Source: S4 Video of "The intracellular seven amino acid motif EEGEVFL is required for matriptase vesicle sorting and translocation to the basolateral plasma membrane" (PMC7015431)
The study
The authors fuse EGFP to the N-terminal fragment of matriptase (Met-1 to Gly-149: cytoplasmic tail, transmembrane domain, half of the SEA domain), a membrane-spanning serine protease, and compare where the normal fusion and its mutants go in cultured epithelial cells.

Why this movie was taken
It is one of four live movies comparing the normal fusion with altered versions. Here MDCK canine kidney cells transiently express the fusion lacking seven cytoplasmic amino acids (residues 33-39). Green is the EGFP-tagged mutant protein, the only marker; untransfected cells would be dark. Single panel, laser scanning confocal, 37°C, 5% CO2. Printed clock runs from 0 to about 5 min, about 0.86 s per frame over 350 frames. Scale bar 10 µm.

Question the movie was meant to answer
Where in the cell is this mutant fusion protein, and how do the structures carrying it behave over time?

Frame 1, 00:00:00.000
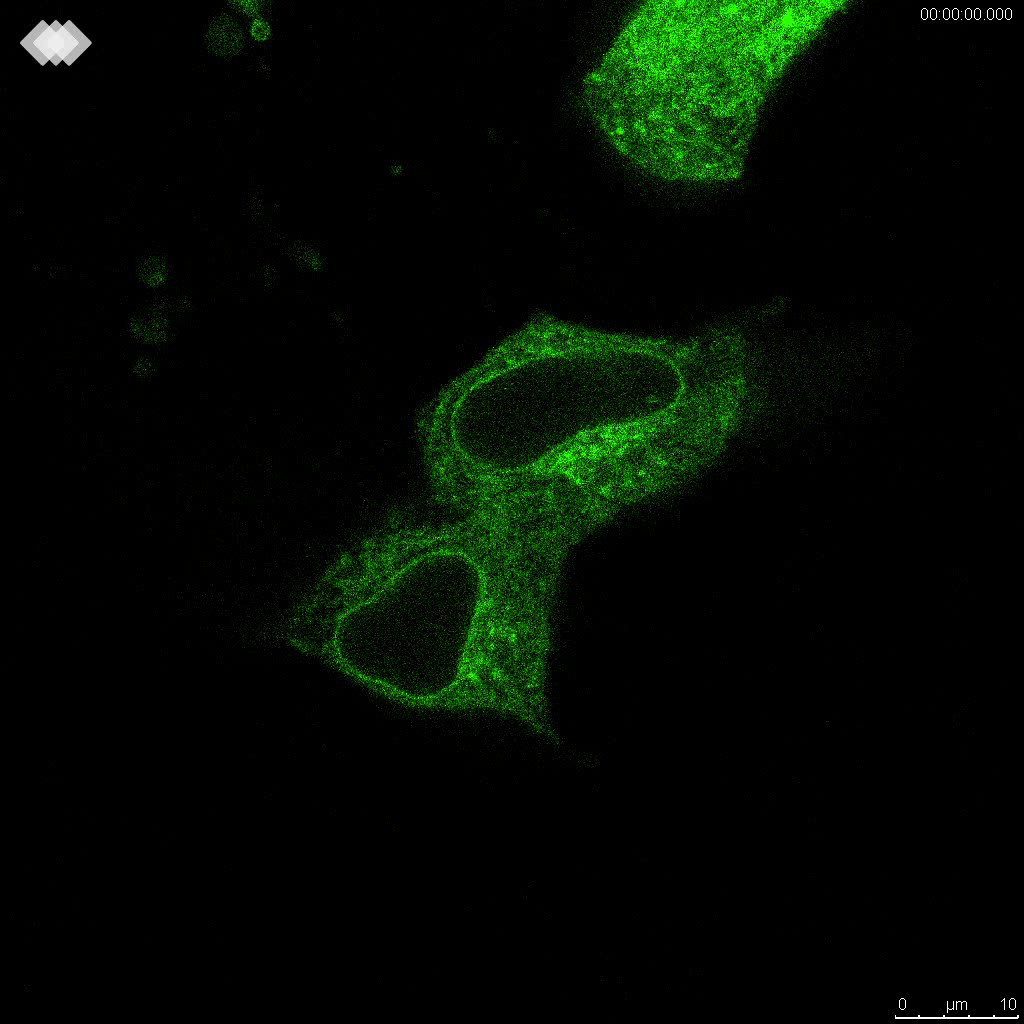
These MDCK cells are carrying the truncated matriptase fusion mostly in the endoplasmic reticulum (ER), with no clear enrichment at the surface. Matriptase is a type II membrane protein: ribosomes insert it into the ER with its N-terminus in the cytosol, so the EGFP should sit on the cytosolic face of whichever membrane holds it. From other work, matriptase normally passes through the Golgi to the plasma membrane, basolaterally in polarized epithelia. Cytoplasmic residues can act as sorting or export signals, and this experiment asks what happens without residues 33-39.

In the two central nuclear profiles, the fusion traces a thin, continuous rim, the nuclear envelope, which is continuous with the ER. A fine mesh fills the surrounding cytoplasm, while the dark nuclear interiors argue against much free EGFP, which would diffuse in. The fusion is concentrated in the concavity of the upper nucleus, probably in the Golgi or dense perinuclear ER; without a second marker I can't tell which. A few puncta could be transport carriers, endosomes or ER junctions. No bright line marks the cell edges or separates the two nuclear territories, so these may be neighbours or one binucleate cell. The cell above expresses far more, so overexpression may contribute to ER loading. Movement can't yet be judged.

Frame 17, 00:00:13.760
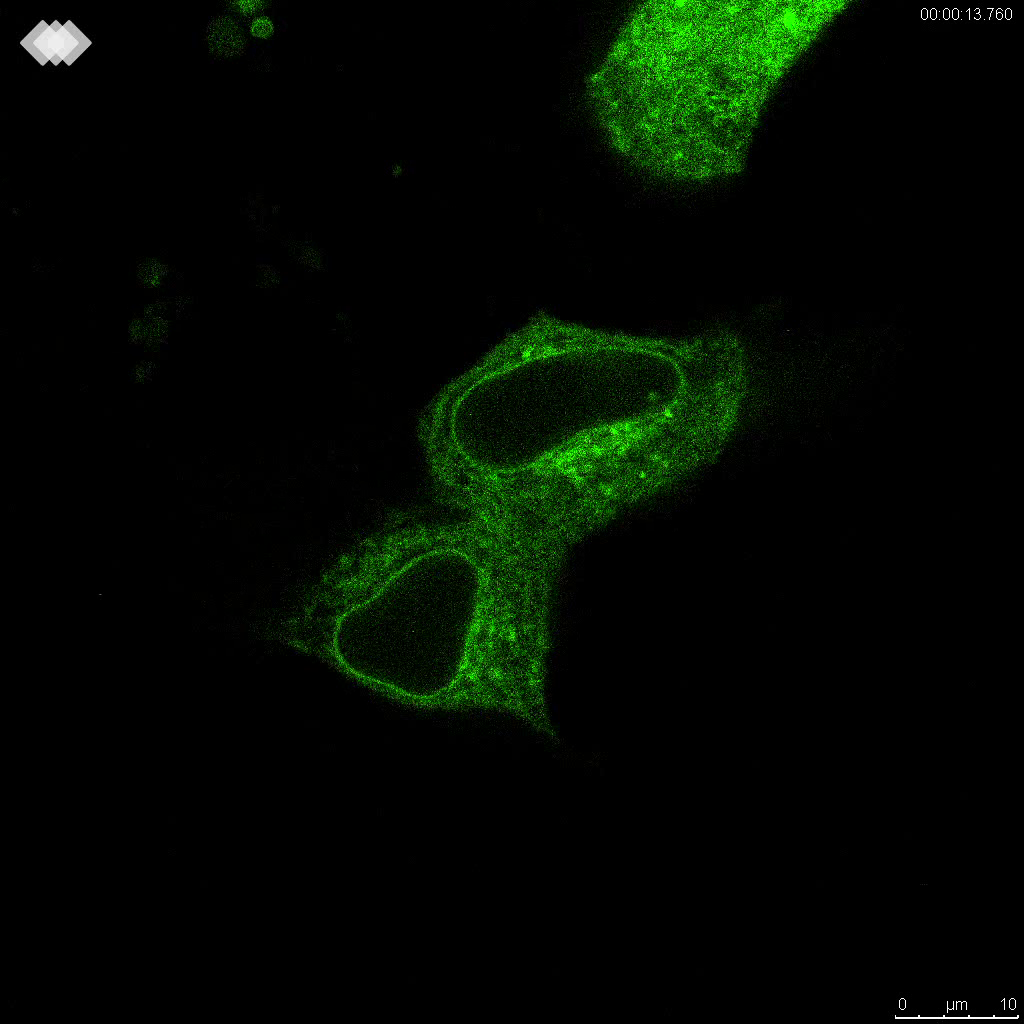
The mutant fusion stays mainly in the ER and nuclear envelope, while a small share sits in compact structures, a few of which come and go. Over about 14 s both nuclear rims, the surrounding mesh and the dense patch in the upper nucleus's concavity keep their places, as expected of resident membrane or a stable Golgi. This stability doesn't mean the molecules are still, since fusion could diffuse within the ER unseen.

Against that background, a bright punctum becomes distinct above the upper nucleus in the last few seconds, and another appears beside its envelope, at the far end of the concavity, only in the latest frame. They are probably vesicular carriers or endosomes moving through the thin optical section; I can't trace a path, so neither direction nor budding from the ER is established. Several puncta beside the lower nucleus barely move.

A small spot inside the upper nuclear profile persists, so it is probably an envelope infolding rather than noise. No surface line has developed.

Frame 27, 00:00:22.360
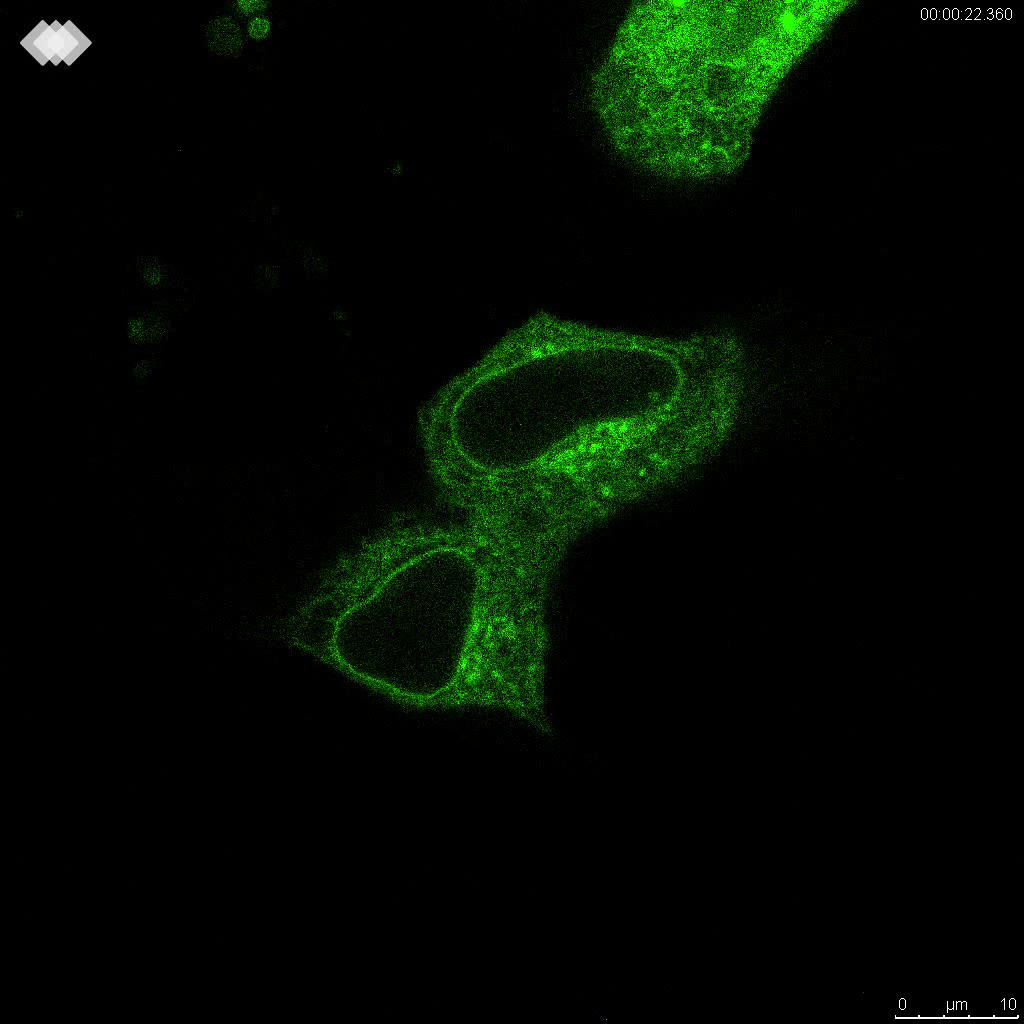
The ER and nuclear envelope still hold most of the mutant fusion, and the compact structures around them now show different lifetimes. The punctum beside the upper nucleus's envelope lasts several seconds, then fades and is gone by 22 s. It probably left the optical section or merged with neighbouring membrane, since bleaching would not remove one spot selectively. The punctum above that nucleus shifts by less than about 1 µm, and a second spot is now clear about 1.5 µm along the envelope from it. Both look more like tethered or slowly moving organelles than carriers on a long run.

In the nuclear concavity, the dense patch holds its position and its bright clumps change only modestly, which fits a Golgi or clustered vesicles better than uniform ER sheets, though ER is not excluded.

The strongly expressing cell now shows a rounded, rimmed dark space about 3 µm across and a smaller ring near its tip. Its nucleus begins to come into view in the same seconds, so the section has probably reached a different height and these compartments were already there. They could be vacuoles or ER wrapped around unlabelled organelles. No continuous surface line appears.

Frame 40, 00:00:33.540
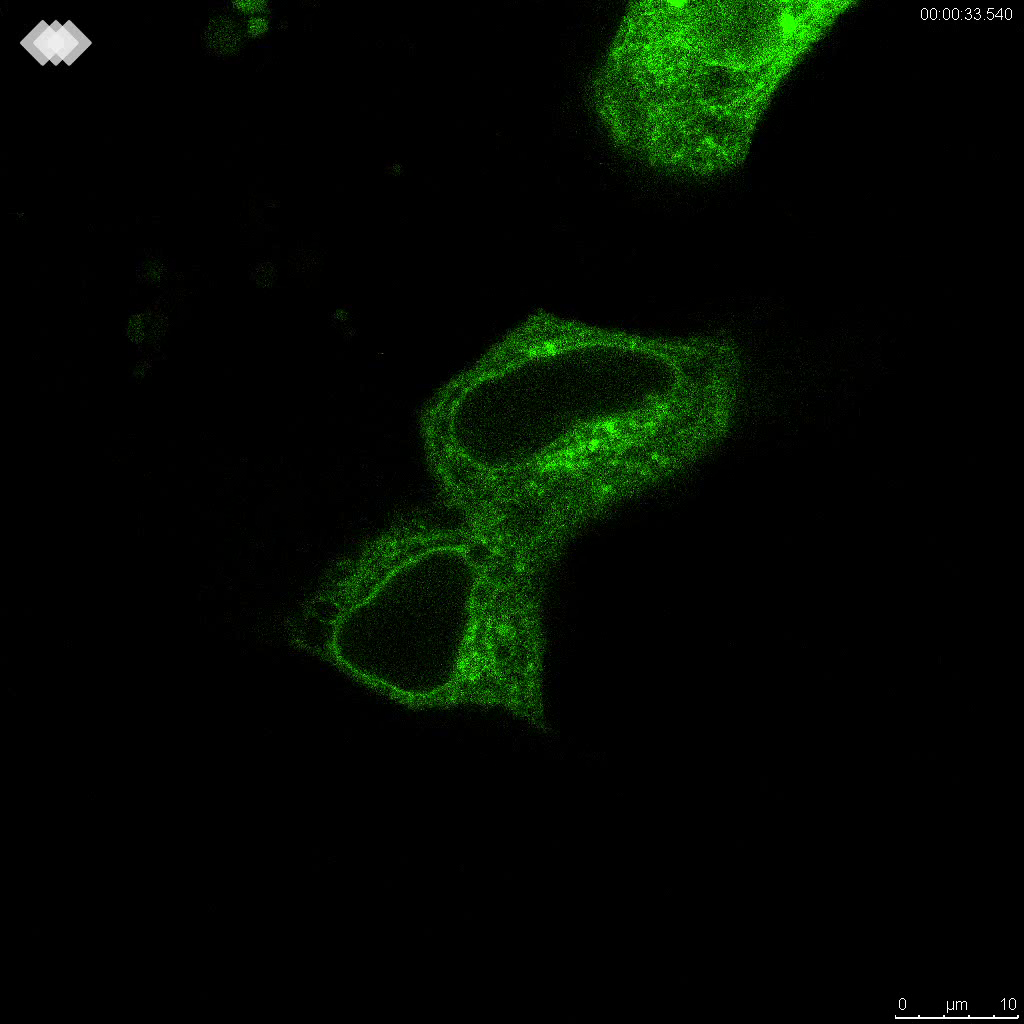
The mutant fusion remains mostly in the ER and nuclear envelope, while some of the brightest membranes beside the upper nucleus prove fixed in place. Above that nucleus the two close spots stay about 1.5 µm apart from 22 s to 34 s, against the envelope, while the second brightens to match the first. The constant spacing gives no sign of docking or fusion, and suggests two separate organelles held in place rather than carriers running along microtubules.

The clumps in the nuclear concavity change while the patch stays put. The section height is probably changing too, because the far end of the upper nuclear rim softens while the strongly expressing cell's nucleus comes further into view, so not all of this is membrane movement. The small spot inside the upper nucleus now blends with the rim, which supports the envelope-fold reading: a fold cut nearer its mouth would look joined to the envelope.

In the strongly expressing cell, the rounded dark space persists while the small ring near the tip is lost, probably because they lie at different heights. No continuous surface line appears.

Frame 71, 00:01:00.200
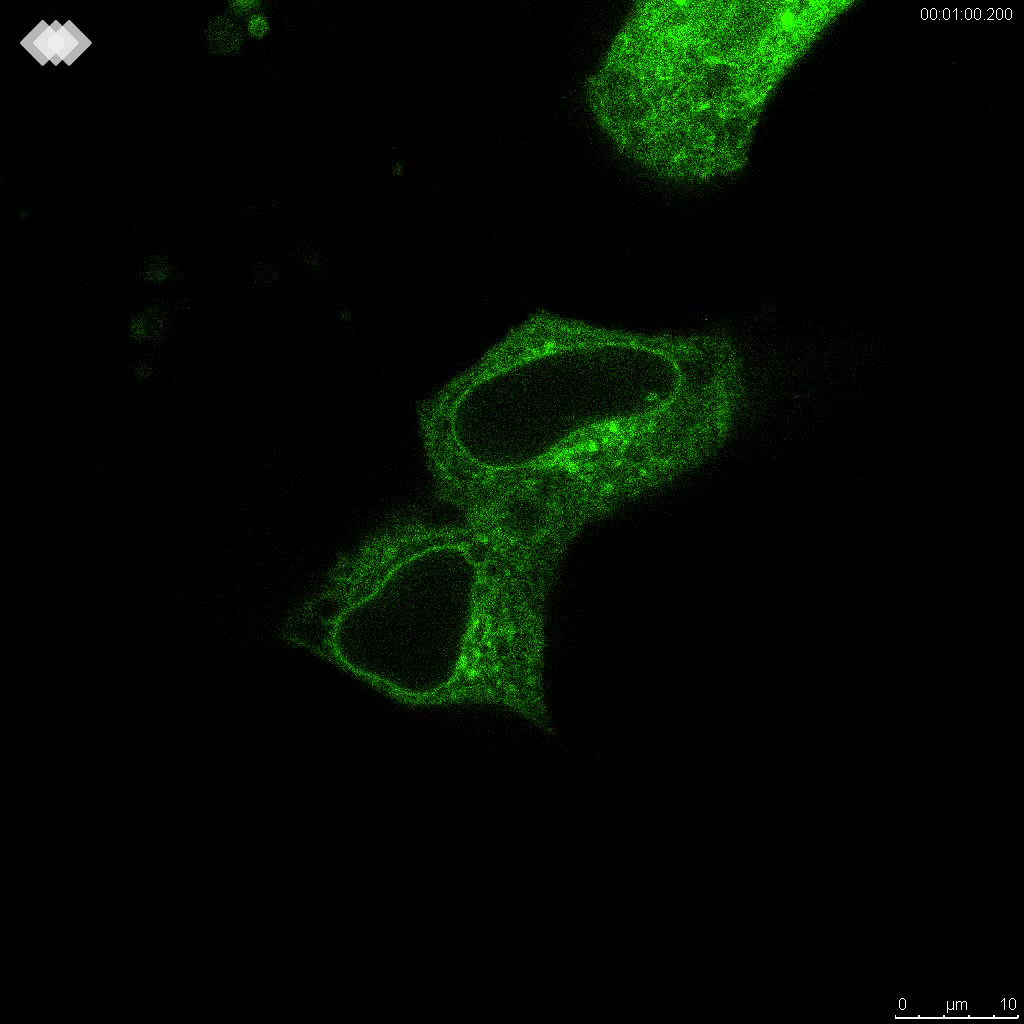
The mutant fusion's distribution does not shift over these 27 s: the ER mesh and nuclear envelope still hold most of it, and no surface line forms. If a large share were leaving the ER, it isn't visible on this timescale, though slow export or balanced delivery and retrieval could go unnoticed.

The upper nucleus's envelope is blurred at its far end at about 42–47 s, then sharpens by 1 min, and the spot inside reappears about 1 µm from the rim, now looking like a tiny ring. A tubular infolding of the envelope cut crosswise would look like this. Its earlier blending with the rim was therefore probably a change in sectioning height, because the strongly expressing cell's nuclear profile grows and then shrinks over the same seconds.

The paired puncta above this nucleus draw apart from about 1.5 to 2.2 µm by 51–54 s and return to about 1.5 µm by 58 s without leaving the envelope; then both dim and the pair fades to little more than one spot. They jostle as two separate organelles. The concavity patch stays anchored, and since its nuclear edge blurs and sharpens with the envelope, part of the change among its clumps is the same shift in height. That fits a Golgi or clustered vesicles with depth, cut at different levels.

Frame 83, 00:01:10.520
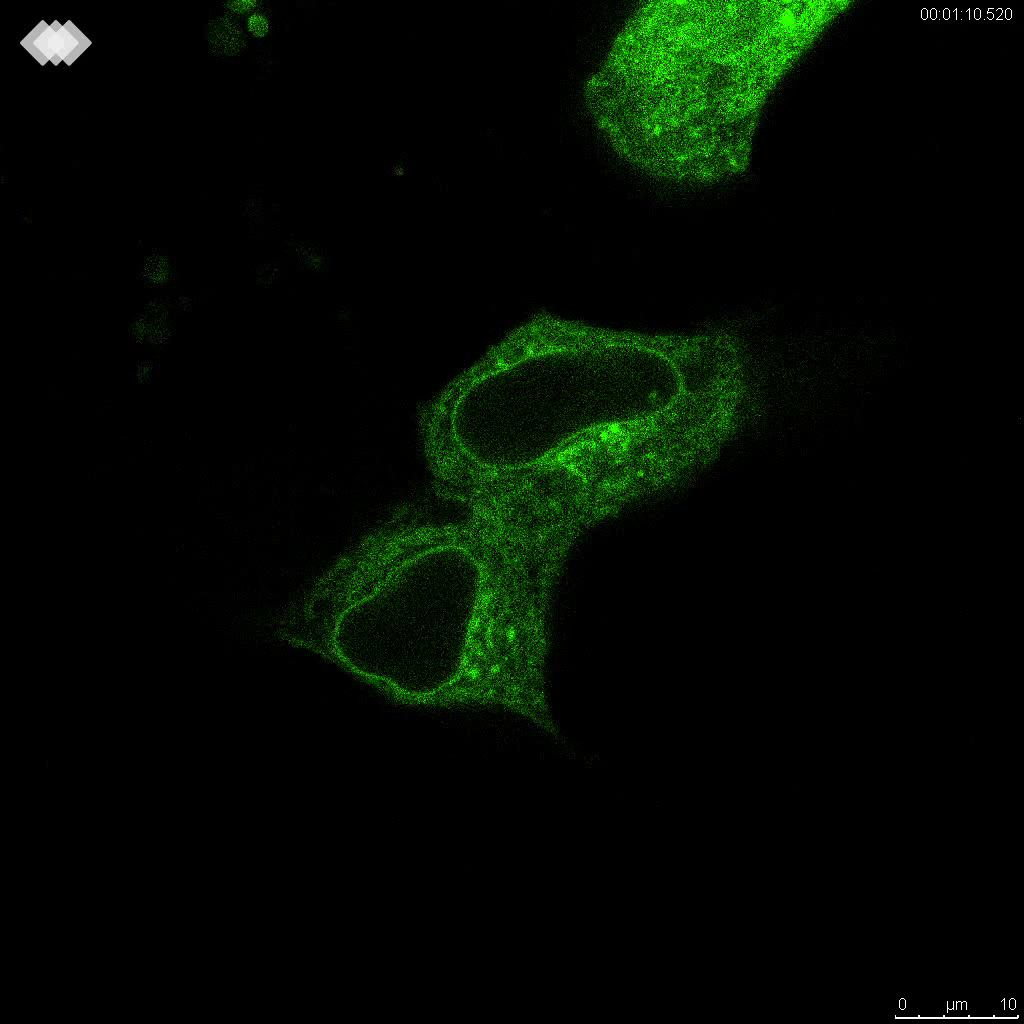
The mutant fusion stays largely in the ER and nuclear envelope over these 10 s, while the optical section returns close to the height at which the movie began. The strongly expressing cell loses its nuclear profile, and beside the lower nucleus a distinct punctum about 3 µm from the envelope stands out where one lay in the first 14 s. It was probably out of section in between rather than newly formed.

Along the upper nucleus's envelope, the earlier pair fades almost in place. Weaker spots remain at its two sites, and another brightens about 4 µm along the rim from about 1 min 7 s. Nothing travels between these sites, so the new spot has probably entered the section.

In the nuclear concavity, the brightest signal is now in a mass beside the nucleus, made of two touching bodies about 1 µm apart, with a curved strand extending from the other end of the patch. Such shapes fit Golgi elements or clustered vesicles. A punctum just outside the patch brightens with almost no displacement, so some carriers are probably tethered.

In the strongly expressing cell, spots are evident near the tip's edge, but being near the surface doesn't show delivery to it, and no continuous surface line forms.

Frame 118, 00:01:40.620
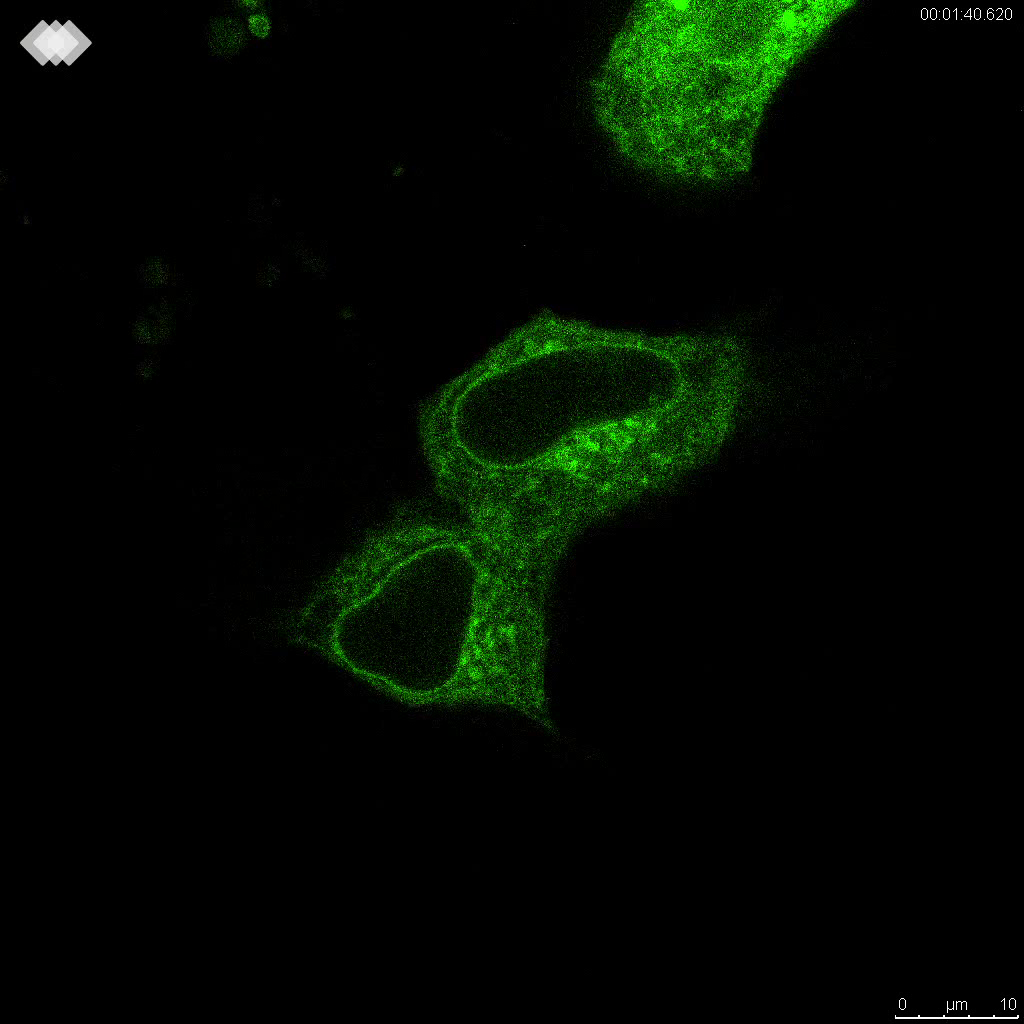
The mutant fusion stays in the ER and nuclear envelope over these 30 s, while the membranes in the upper nucleus's concavity show their structure more clearly. The body nearest the envelope holds its place until about 1 min 21 s, then fades and is gone by about 1 min 26 s. Around it a V-shaped strand and a small ring, roughly 1 µm wide, stand out at about 1 min 16–23 s; folded or ring-shaped Golgi elements would look like this, though clustered vesicles remain possible. From about 1 min 31 s a punctum sits on the envelope about 1.5 µm farther along, and by 1 min 40 s compact bodies stand out within the patch. The patch never leaves its place.

The punctum just outside the patch stays bright with little displacement until about 1 min 23 s and is gone by about 1 min 31 s, so it more likely left the section or joined nearby membrane than made a long visible run.

The spot inside the nucleus persists to 1 min 35 s, then fades toward the rim, while the strongly expressing cell's nuclear profile returns. The section height is therefore changing again, which probably explains part of the change in the patch. No continuous surface line develops.

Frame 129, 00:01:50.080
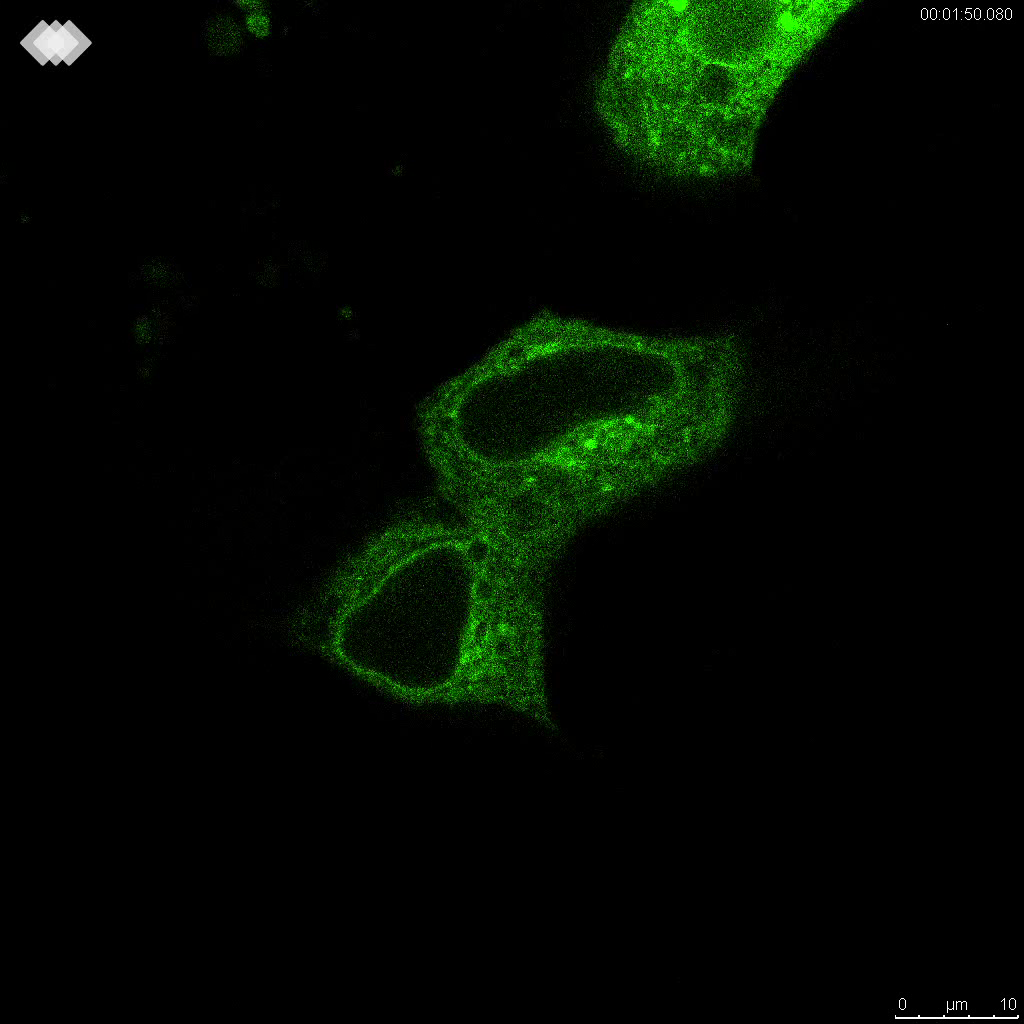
The mutant fusion still fills the ER and nuclear envelope, and its network now outlines several round, unlabelled compartments. In the strongly expressing cell, a dark space about 3 µm across is distinct under the nucleus by about 1 min 47 s. By 1 min 50 s smaller ones, 1 to 2 µm wide, lie beside the lower nucleus and above the upper one. These are probably ER wrapped around vacuoles, lysosomes or lipid droplets that exclude the fusion. Their appearance in separate cells within seconds, while the upper nuclear rim blurs and its profile shrinks slightly, points to a small focus shift rather than new vacuoles forming.

In the nuclear concavity, two compact puncta stand out by 1 min 45 s and then hold position for 5 s, as does a fainter one farther out. Anchored organelles or Golgi-associated clusters fit better than carriers in transit. Still no surface line forms, so export remains undetected.

